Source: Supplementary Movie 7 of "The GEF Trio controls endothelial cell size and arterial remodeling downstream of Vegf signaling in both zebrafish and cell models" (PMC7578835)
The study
The authors ask how the size and shape of endothelial cells, and the diameter of arteries, are regulated. They use zebrafish embryos and cultured human endothelial cells, and test the guanine nucleotide exchange factor Trio, a regulator of Rho GTPases, by expressing a truncated form, TrioN.

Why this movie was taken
It is the control for a companion movie of TrioN-GFP cells. The cells here, cultured human endothelial cells (HUVEC according to the methods; the movie legend says only endothelial cells), received a control GFP construct without Trio. Three panels appear to show the same field in separate channels: left, control GFP (green); middle, Lifeact-mScarlet, which labels F-actin (red); right, VE-cadherin, a cell-cell junction protein, labelled live with a non-blocking Alexa-647 antibody (white). Time-lapse confocal imaging for 17 h at 30 frames per hour (one every 2 min), played at 20 frames per second. No clock is visible in the frames checked. Scale bar 20 µm.

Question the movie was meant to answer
How do the F-actin, cell edges, cell shape and size, and VE-cadherin signal of control cells behave over these hours?

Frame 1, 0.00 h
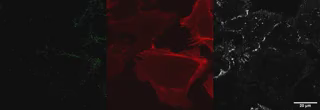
These endothelial cells form a sheet in culture, as they do in the lining of a vessel. VE-cadherin joins neighbours by binding across the cell border and connects through catenins to actin. In endothelium generally, Rac-driven branched actin pushes lamellae over neighbouring cells and helps new VE-cadherin contacts form (PMC7815704), while RhoA-driven actomyosin pulls on them. Pulled junctions tend to look broken and comb-like; relaxed ones look more linear. Trio's N-terminal exchange domain activates Rac1 and RhoG (PMC8467920), so this control shows how cells set their edges and spread area without that extra input.

At the start, the junctions look immature or under tension: VE-cadherin forms interrupted lines and puncta, with short comb-like strands near one tip of the central cell. That cell carries a thick actin bundle along one margin, probably contractile, around a dimmer interior, and has a broad, flat extension on the opposite side. Its neighbour sends short actin bundles toward the dark area between them. VE-cadherin runs along part of that area's border, so it is more likely a cell with little Lifeact than a hole in the sheet. Lifeact levels differ between cells, so brightness alone does not measure F-actin. The faint threads in the control-GFP channel copy the Lifeact bundles instead of filling cells, so they are probably spill-over from Lifeact, and no cell shows clear control GFP yet.

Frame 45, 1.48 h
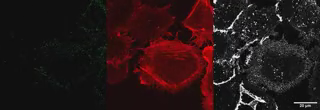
The central cell reorganises its edge: it withdraws one extension, then protrudes on the opposite side. Its broad tail shortens over roughly the first hour, probably pulled in by actomyosin. At about 1 h, a small actin-rich lamella breaks out beyond the thick bundle and within about 15 min widens along most of that margin, as expected of branched-actin growth, probably Rac-driven. The bundle is left inside the cell, now as several parallel strands, and the cell becomes rounder. By 1.48 h the lamella's bright front has faded and its edge is spiky, so the advance has slowed.

Neighbouring cells meanwhile build more continuous, linear VE-cadherin junctions. The central cell instead carries stippled VE-cadherin around its periphery, with short junctions mainly on one side, so most of its edge seems unattached. Accumulating antibody or a focus shift could add to the overall brightening, but not easily to the new line pattern. The space ahead of the lamella now also lacks VE-cadherin puncta, so part of it may be a real gap.

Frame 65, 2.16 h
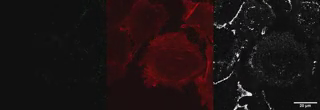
The central cell resumes its advance into the space ahead of its earlier lamella. Two narrow protrusions emerge by 1.72 h and are replaced by 1.82 h by one broad, actin-rich lamella, probably branched-actin growth filling in between them. The parallel bundles behind it thin, which suggests lower tension there. On the flank facing its neighbours, the pointed corner draws in, leaving spikes that are probably retraction fibres, and the cell becomes rounder.

That flank also loses contact: the VE-cadherin line beside it breaks into short pieces from about 1.9 h as a gap opens in Lifeact. Elsewhere, the small triangle of junctions collapses into a compact, VE-cadherin-rich wedge, so membranes probably converge or overlap there. The neighbour on the other flank pushes out a lamella until about 1.7 h, then its edge smooths into an actin-lined arc and draws back.

All channels dim together at 2.16 h, so this is probably focus, not actin or cadherin loss.

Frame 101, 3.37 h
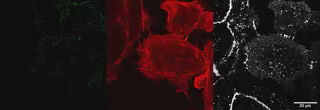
The central cell turns its advance into contact with the neighbour ahead. Their lamellae meet at about 2.36 h, and actin bundles then line up along the shared margin. VE-cadherin appears there as short pieces by about 2.97 h. By 3.37 h these form a comb across the border and thin actin strands span a partly reopened gap, so this new junction is probably under actomyosin pull. The neighbour has meanwhile compacted, with a spiky margin at 3.17 h that suggests retraction. On its flank, the central cell also closes much of the earlier gap against the elongated neighbour, but VE-cadherin there remains in short dashes.

The Lifeact-poor cells behave differently: their VE-cadherin-rich wedge resolves by 2.77 h into a sharp corner between continuous lines, consistent with overlapping membranes settling into a linear junction. Stipples across the central cell become clearer, probably surface or internalised VE-cadherin. Lifeact brightens too, supporting a focus contribution to the earlier dimming.

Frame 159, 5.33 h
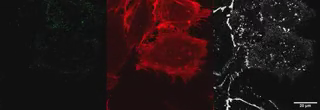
The neighbour ahead closes the space between itself and the elongated cell, repeating the sequence the central cell showed near 1 h. A straight, probably contractile actin bundle forms along its margin by 3.71 h. A lamella breaks out beyond it by 4.01 h and spreads fast until 4.35 h, leaving the bundle inside, where several strands appear. The central cell ruffles into the gap too, and arc-edged holes shrink until actin is concentrated at the meeting edges by 5.33 h, probably overlapping lamellae. VE-cadherin there is still puncta and short pieces, so covering the gap comes well before a linear junction.

On its other flank, the central cell loses its neighbour, which withdraws from view between about 4.35 and 4.99 h. VE-cadherin pieces there stretch into a thin strand, then vanish. The freed margin turns spiky and by 5.33 h protrudes again, perhaps because contact no longer restrains it.

Among the Lifeact-poor cells, one VE-cadherin line lengthens by 4.01 h, then fragments by 4.99 h, so linear junctions remain reversible.

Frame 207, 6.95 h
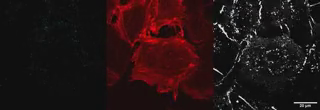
The central cell switches from protruding to contracting and back, repeating the bundle-then-lamella sequence on its free margin. A ruffling lamella advances there by about 12 µm within five or six minutes at 5.60 h, but it is drawn back over the next half hour and the edge is straight by 6.14 h along parallel actin bundles, probably contractile. By 6.68 h a spiky lamella breaks out beyond them and gains about 14 µm in some 10 minutes, probably by Rac-driven branched actin; by 6.95 h its front has already slipped back slightly.

The closure toward the neighbour ahead fails: holes reopen by 5.60–5.67 h, then are bridged by actin strands with VE-cadherin pieces at their ends. By 6.95 h they have become one actin-rimmed gap, so overlapping lamellae without a continuous junction did not hold, probably because both cells pulled back.

On the flank left free earlier, a cell with little Lifeact arrives. A short VE-cadherin line appears where it meets the central cell's pointed corner from about 6.1–6.3 h and grows along that flank by 6.68 h, so contact quickly recruits cadherin. VE-cadherin also becomes more linear between the neighbour ahead and the elongated cell. Inside the central cell, puncta gather in a ring by 6.95 h, possibly internalised VE-cadherin around the nucleus.

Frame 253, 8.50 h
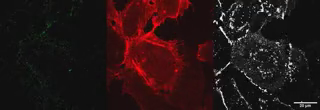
The central cell trades its free margin for a junction. Its lamella is notched and partly drawn in by about 7.2 h, but the cell tries once more: a ruffle refills the notch and advances about 13 µm in 10 minutes up to 7.5 h. This too is drawn in, leaving spikes at 7.72 h, while the Lifeact-poor cell beside it spreads into the space. VE-cadherin then assembles quickly along the meeting edge: dashes at 7.99 h become a smooth, curved line ending in a bright vertex by 8.16–8.23 h. The line persists, slightly beaded, at 8.50 h. Parallel actin bundles gather just inside this border, suggesting that junction and contractile actin are aligning. The cell body narrows, and spikes on the opposite flank, where VE-cadherin stays in clustered pieces, suggest pulling there.

Toward the neighbour ahead, the gap narrows until about 7.72 h but reopens. A VE-cadherin strand spans its outer side at 8.23 h and is gone by 8.50 h, probably snapped or pulled away as the adjoining Lifeact-poor cell withdraws. Contact persists through one actin-rich tether with VE-cadherin along it. The neighbour's edge, now released, spreads a ruffled lamella sideways, again suggesting that lost contact permits protrusion.

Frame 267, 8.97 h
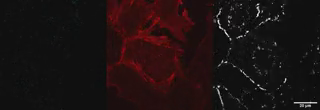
The central cell again pushes a lamella beyond its bundled margin, into the gap beside the neighbour ahead. The lamella appears by 8.57 h and spreads until about 8.67 h; parallel actin strands then run through it and its edge straightens by 8.90 h, probably as actomyosin takes over from branched-actin growth. The facing cell responds with finger-like protrusions at 8.74 h, which fill into a broad lamella by 8.90 h. This leaves only a narrow cleft, without a clear VE-cadherin line along it, so proximity again precedes any junction.

On the free-facing flank, the VE-cadherin pieces draw toward one end and mostly disappear by 8.80 h as the contacting cell pulls away. A weakly labelled cell then spreads toward the central cell, with a short VE-cadherin arc near the corner by 8.97 h. The junction formed by 8.50 h holds and looks more linear, suggesting it is maturing.

The final dimming affects all channels, so the fainter surface stipples probably reflect focus.

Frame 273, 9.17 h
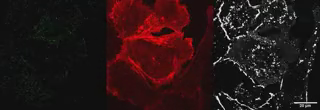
The central cell and the neighbour ahead almost close the gap between them in about 10 minutes. After 9.01 h the central cell spreads a lamella from its outer corner, probably by branched-actin growth, and by 9.11 h this meets the neighbour's pointed tip, enclosing the opening. The neighbour also ruffles into the slit beside the actin tethers, so by 9.17 h only a narrow actin-rimmed hole remains. The parallel bundles persist behind the front, so contractile and protrusive actin coexist in one cell.

Weak, diffuse VE-cadherin signal covers the lamella, but no line marks the new contact: the membranes meet before a junction assembles. In other HUVEC work, VE-cadherin first spreads as a loose plaque where a lamella overlaps its neighbour and is clustered into the junction afterwards (PMC7815704).

The Lifeact-poor cell across the central cell's linear junction begins to show a faint, diffuse control GFP signal, probably its first detectable expression. The brighter threads in that channel at the ruffle still follow actin, so they are probably Lifeact spill-over.

Farther out, VE-cadherin puncta resolve into a long, more continuous line among the Lifeact-poor cells. Lifeact and VE-cadherin recover within one frame, supporting focus as the cause of the dimming at 8.97 h.

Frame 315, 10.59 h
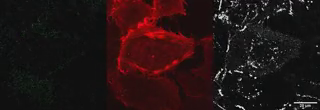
The gap toward the neighbour ahead closes and reopens twice, so covering it still does not hold. Ruffles from both cells reduce it to a mesh of small holes by 9.65 h, probably as protrusive actin fills in. By 10.12 h the neighbour's edge has drawn back into an arc bridged by thin actin strands. New ruffles refill most of it by 10.36 h, but by 10.59 h the neighbour has retracted and one compact actin knot remains. VE-cadherin extends along part of this contact at 9.88–10.12 h, then breaks into pieces.

The central cell also loses its linear junction on the opposite flank, in two steps. The outer half breaks into pieces by about 9.6 h, while the inner half stays a smooth curve until 10.42 h; it then swings inward and becomes dashes by 10.59 h. The cell across it, now filling with diffuse control GFP, slides beneath the central cell meanwhile, and VE-cadherin lengthens along the adjoining border as the vertex moves, so this looks like a change of partner rather than simple detachment. The central cell becomes oval, with actin bundles around much of its periphery, probably contractile. The long outer VE-cadherin line disperses by 9.65 h as its cell apparently withdraws; weakly labelled cells then spread into the freed space by 10.59 h, without a clear junction yet.

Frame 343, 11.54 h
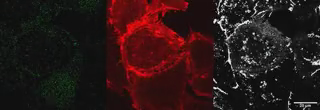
The central cell becomes rounder and rebuilds junctions as its free corner cycles between protrusion and contraction. A broad lamella spreads there by 10.76 h, probably by branched-actin growth, then draws in with the pointed tip by 11.06 h. A weakly labelled cell meanwhile approaches from that side. Renewed protrusion meets it by 11.37 h, with thin actin bridges across the cleft. By 11.54 h the lamella has become parallel strands, and VE-cadherin pieces mark the contact, again following the membranes' meeting.

On the opposite flank, VE-cadherin pieces join into a long line by 11.06 h, which then persists and extends around the corner toward the neighbour ahead. This junction is with a different cell from the one lost earlier, because the GFP-containing cell now lies below the central cell and brightens there. The central cell pushes a short extension down beside that cell at about 10.9–11.1 h and takes it back by 11.37 h. Toward the neighbour ahead, actin tethers and aligned VE-cadherin strands span small holes, suggesting contact under tension. By 11.54 h actin bundles almost encircle the cell, probably a contractile belt, with short VE-cadherin pieces also along its lower margin.

The perinuclear VE-cadherin ring looks denser, but all channels brighten at the end, so focus may contribute.

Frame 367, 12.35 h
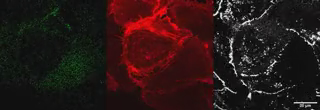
The weakly labelled cell beside the central cell's free corner spreads into the gap and, with the central cell, nearly closes it. It advances as a rounded lobe from 11.67 h, with an actin-rich front by 11.94 h, probably driven by branched actin. The central cell's edge meanwhile stays a bundle-lined concave arc, probably contractile. Between 12.21 and 12.35 h, the central cell pushes a ruffled lamella beyond that arc, leaving only small holes. Signal in the control-GFP channel at this ruffle follows the actin pattern, so it is probably Lifeact spill-over. No clear VE-cadherin line marks the meeting edges yet.

The GFP-containing cell below also broadens and its diffuse control GFP grows stronger as it wedges between the central cell and the arriving one. Their shared VE-cadherin border shifts away from the central cell, appearing dashed at 11.94 h but more continuous by 12.35 h, so this junction reorganises as its cells move. Another VE-cadherin line advances with a cell entering from below.

Toward the neighbour ahead, VE-cadherin strands become a long line by 12.35 h, suggesting that this previously unstable contact is consolidating.

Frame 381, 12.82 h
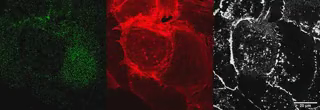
The central cell gives up its pointed free corner and rounds up, while the GFP-containing cell takes over the freed space. Its upper lamella still spreads at 12.41 h, but by 12.51 h the corner has drawn in, and actin strands then curve around that flank, consistent with actomyosin contraction. The GFP-containing cell withdraws its lower tip and shifts up along this flank, probably separating the central cell from the arriving one. VE-cadherin marks the shared flank as short, partly comb-like pieces, so their contact looks young or under tension.

Below, the VE-cadherin vertex and the short line under the central cell are lost by 12.75 h and borders realign around a Lifeact-poor cell moving in, suggesting neighbour exchange.

The consolidation suggested at 12.35 h toward the neighbour ahead was brief: that VE-cadherin line splits into strands across the border, beside a persistent actin-rimmed hole. VE-cadherin on the opposite flank instead becomes a thicker, continuous arc, so junctions of one cell mature and fail independently.

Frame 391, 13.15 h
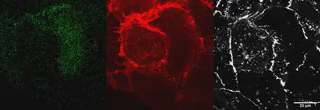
The GFP-containing cell migrates around the central cell and wedges between it and the neighbour ahead, so the contact they repeatedly failed to hold is being partly replaced by contacts with a third cell. By 12.99 h its front has spread over the actin-rimmed hole, and by 13.05 h it is a rounded lobe edged with actin, probably branched-actin growth. Control GFP extends into the lobe as the cell's outer and lower margins draw in, leaving a small gap at 13.05 h, so the cell shifts rather than simply enlarging. The thick actin zone shared by the central cell and its neighbour splits from this side into a fork, narrowing their contact.

VE-cadherin on the flank shared with the GFP-containing cell changes from fine combs to a thicker, more continuous but jagged line by 13.15 h, suggesting maturation under tension. VE-cadherin strands also align around the advancing lobe. On the opposite flank, the central cell's junction straightens, thins and reaches the lower vertex, while its actin-lined, spiky body compacts, consistent with contraction.

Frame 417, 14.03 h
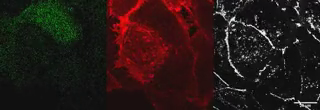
The GFP-containing cell completes its wedge, and the border it shares with the central cell matures into a linear junction. Its control GFP draws up from the lower flank and collects between the central cell and the neighbour ahead, as if a trailing end were retracting. VE-cadherin along the border joins into a nearly continuous arc by 13.59 h and persists, with a branch below the withdrawing end, probably marking the border with a cell moving in. The thick actin branch along this contact meanwhile thins into fine strands, consistent with lower tension as the junction matures.

The central cell's lower contact is short-lived. VE-cadherin dashes form a thin line above a bundled actin arc by 13.73 h; the arc then fades and a ruffled, spiky margin spreads below it, while the line is gone by 14.03 h. The opposite junction remains continuous but detaches from its lower vertex by 13.90 h.

On the GFP-containing cell's outer side, actin-rimmed holes widen from 13.73 h as VE-cadherin fragments, so strengthening one border does not protect another.

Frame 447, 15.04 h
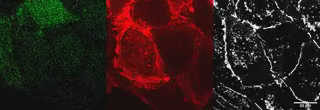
The central cell turns a spiky, partly unattached margin into a polygonal border with junctions on nearly every side. The flank facing the Lifeact-poor cell pulls in first: by 14.37 h an actin bundle lies behind spikes that are probably retraction fibres, consistent with actomyosin contraction. Its lower lamella then flattens into parallel strands, and the lower corner extends after 14.71 h. By 15.04 h actin bundles line most of its sides.

The Lifeact-poor cell settles against the contracted flank; it is probably the cell suspected of moving in at 14.03 h. The junction there forms in two attempts: a short, smooth VE-cadherin line present by 14.50 h breaks into strands and dashes at about 14.6–14.9 h, just as the cell above pulls away from this corner, and rejoins as a longer, nearly continuous line by 15.04 h. Thinner VE-cadherin also builds below the central cell, and these borders meet the Lifeact-poor cell's outer junction at a shared vertex.

The GFP-containing cell gives up much of its matured border with the central cell: its lobe draws back into a blunt edge, while actin and VE-cadherin concentrate at the remaining corner, probably a tension point. Ruffling actin closes its outer holes, but the Lifeact-poor cell's outer junction detaches at its upper end by 14.88 h.

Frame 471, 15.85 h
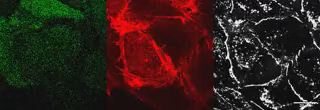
The central cell protrudes again from a cornered, junction-bounded state, and its borders change in opposite directions. From 15.18 h a lamella grows at the lower corner beyond the bundled flank and widens until about 15.72 h, probably by branched actin. By 15.85 h thick strands and spikes occupy it, suggesting that actomyosin is taking over.

This protrusion coincides with loosening of the junctions it meets. VE-cadherin along the flank shared with the Lifeact-poor cell breaks into dashes by about 15.31 h, and the shared vertex opens as one line detaches, then broadens into combs across the border, consistent with pulling. The Lifeact-poor cell's outer junction shortens and fragments. Below the central cell, VE-cadherin instead joins into a thicker, continuous line.

Along its upper border, the Lifeact-poor cell gains a long VE-cadherin line by 15.58 h. Small holes open at the ends of this border, yet the line persists. By 15.85 h the strongly GFP-containing cell extends along it beside a straight actin bundle, probably aligning with the new junction.

Diffuse control GFP is now clear in the central cell and the Lifeact-poor cell too, brightest over their cell bodies, so the construct is being expressed widely, including in the cell followed here.

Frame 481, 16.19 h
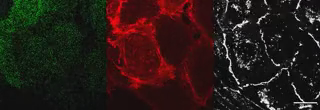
The GFP-containing cell lets go of the Lifeact-poor cell's upper border, and the central cell expands into the space. Between 15.85 and 15.92 h its pointed GFP tip and straight actin bundle disappear, and the long VE-cadherin line splits, so the alignment suggested at 15.85 h was brief. The bundle was perhaps contractile and pulled the tip in. The central cell's upper corner then spreads beyond its arched bundle, mainly from 15.95 to 16.12 h. The arc remains inside as loosening strands, again consistent with branched-actin growth past a contractile edge.

The flank shared with the Lifeact-poor cell recovers: VE-cadherin dashes join the inner piece of the split line by 16.02 h and form a long, curved junction. Its bordering actin bundle thins while the comb-like vertex below condenses by 16.09 h, suggesting relaxed pulling. VE-cadherin briefly traces the advancing upper edge at 16.09–16.12 h, then becomes jagged and broken. Holes beside the Lifeact-poor cell's outer border widen, so repair remains local.

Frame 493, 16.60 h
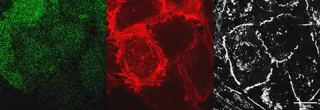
The central cell runs through its contract-then-protrude cycle again in under half an hour, now against the Lifeact-poor cell. By 16.33 h a taut actin bundle straightens the shared flank and the lower lamella draws into a corner, while VE-cadherin on that flank and at the vertex breaks into pieces, consistent with actomyosin pulling. At 16.46 h a ruffle breaks out beyond the bundle, probably through branched actin, and it spreads along the flank by 16.60 h, leaving parallel strands inside and a rounder actin outline. VE-cadherin rejoins there as a jagged line, so the recovery seen at 16.19 h was lost and only partly regained.

The central cell's upper border briefly does the opposite: VE-cadherin pieces join there by 16.26 h and by 16.46 h run around the corner into the long junction on the opposite flank, before a break opens at that corner by 16.60 h.

The Lifeact-poor cell meanwhile rebuilds its upper border: VE-cadherin dashes appear by 16.39 h and form an arc by 16.60 h, as an actin-rich neighbouring edge covers most of the holes there. Its lower border also becomes a curved junction. The central cell's long opposite junction persists. All channels brighten at the end, so the clearer perinuclear VE-cadherin ring may reflect focus.

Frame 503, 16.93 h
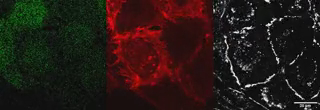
The central cell carries the protrusion begun at 16.46 h across the whole flank facing the Lifeact-poor cell, and this time the junction moves with it. A pointed lamella at 16.66 h broadens by 16.70 h and reaches the upper corner by 16.76 h, probably through branched actin, while the parallel bundles behind it loosen, suggesting lower tension. VE-cadherin shifts outward and smooths into a long line that joins the lower junction by 16.76–16.87 h, so a junction can be remodelled without being lost.

The Lifeact-poor cell yields ground: its lower junction shortens and detaches as the vertex is pushed toward the next border. Its upper VE-cadherin arc fragments by 16.70 h, then returns as a straighter line by 16.87 h beside a straightening actin edge.

On the central cell's upper border, VE-cadherin breaks into strands and holes widen by 16.93 h, while the opposite junction persists. The vertex also loses VE-cadherin at 16.93 h, though all channels dim then. Near the end, these control cells are still exchanging local gains and losses of territory.

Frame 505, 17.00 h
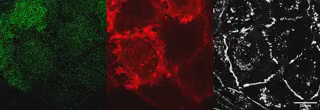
The central cell starts to lose the flank it had just gained, apparently turning from protrusion back to contraction within four minutes. Its lamella facing the Lifeact-poor cell narrows into a denser, spiky actin band by 17.00 h. The smooth VE-cadherin line there shifts inward, becomes jagged at 16.97 h and then splits below the upper corner, consistent with renewed actomyosin pulling. Lifeact and GFP recover from the dimming, yet VE-cadherin at the lower vertex stays faint and diffuse, so its loss there is probably real.

The cell above the Lifeact-poor cell sends out small actin spikes at 16.97 h that become a compact ruffle by 17.00 h, probably branched actin. The VE-cadherin line nearby persists but separates from the corner. The central cell's opposite and lower junctions hold.

Without TrioN, these cells have repeatedly formed linear junctions, but over 17 h protrusion and contraction kept remodelling their edges. The central cell, now containing diffuse control GFP, shows no lasting spreading: its traced outline covers roughly 1,650 µm² at 16.97 h, against about 1,830 µm² at the start.

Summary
These endothelial cells keep adjusting their borders through a balance between protrusion, probably Rac-driven branched actin, and actomyosin contraction, with VE-cadherin joining the edges that meet. At 0 h, junctions are mostly broken lines and puncta. The central cell withdraws its tail, then repeatedly draws an edge straight along actin bundles and pushes a lamella beyond them (about 1, 6.1–6.9 and 16.3–16.6 h). Five lamellae followed at fixed places on its edge advanced 10–14 µm in about 5–18 minutes; those on the free margin were drawn back within roughly half an hour. Membranes usually meet before VE-cadherin lines appear: lamellae touch at 2.36 h, but cadherin pieces follow by 2.97 h. Contact with the neighbour ahead closes and reopens from 5 to 12 h. A cell that starts to show control GFP at about 9 h shares a linear junction with the central cell, leaves it by 10.6 h, slides below it and wedges between it and the neighbour ahead (13.0–14.0 h), so cells exchange partners. By 15.04 h, VE-cadherin borders nearly every side of the central cell, which has become compact and polygonal. These junctions still break and reform; at 16.7–16.9 h one moves outward with a lamella, then turns jagged and splits by 17.00 h. Other borders hold, so remodelling is local.

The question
The movie answers most of it. Control cells keep dynamic edges, with F-actin alternating between peripheral bundles and ruffled lamellae that mostly retract. The central cell goes from tailed (0.00 h) to broad (6.95 h), rounded (11.54 h) and polygonal (15.04, 17.00 h). Its hand-traced area is about 1,830 µm² at the start, varies between about 1,350 and 1,780 µm² and is about 1,650 µm² at 16.97 h, so it does not enlarge; its length-to-width ratio rises to about 1.7 at times but is near 1 at the end, so it does not stay elongated. VE-cadherin changes from interrupted to longer, often linear lines (0.00 versus 15.04 h), but these remain reversible (17.00 h). Diffuse control GFP is not detectable before about 9 h; it rises in the central cell from about 12.5 h and is clear there by 15.85 h. The earlier threads in that channel follow Lifeact and are probably spill-over, so the first half of the movie shows cells before measurable expression. Only one cell is followed closely, and antibody accumulation, focus and a gradual rise in Lifeact affect brightness. Trio's effect requires the companion movie.

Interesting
1. A lamella often breaks out just beyond a straight actin bundle (1, 4, 6.7, 16.5 h). Tension and Rac activity may alternate at one edge, or the bundle's myosin may help launch the lamella: in cultured HUVEC, inhibiting myosin II nearly abolished local lamellipodia while stress fibres remained (PMC4320108). I am confident of the sequence, not the cause. Rac and RhoA biosensors, with myosin, ROCK or Arp2/3 inhibition, could separate these.

2. A junction survives one protrusion (16.7–16.9 h) but fragments during another (15.2–15.3 h). Junction maturity, local cadherin density or bundle tension may decide whether cadherin moves with the membrane or tears. My confidence is low, from two events. Laser ablation of bundles and tagged α-catenin or vinculin could test it.

3. VE-cadherin puncta form a ring inside the central cell (6.95, 11.54 h) and similar clusters in neighbours (17.00 h). They may be endocytosed, antibody-bound cadherin gathering around the nucleus, perhaps feeding junction turnover. The pattern is clear; internalisation is moderately likely. Acid-washing surface antibody, Rab5 or Rab11 markers and dynamin inhibition could test this; cells labelled only at the end would show whether antibody exposure causes it.

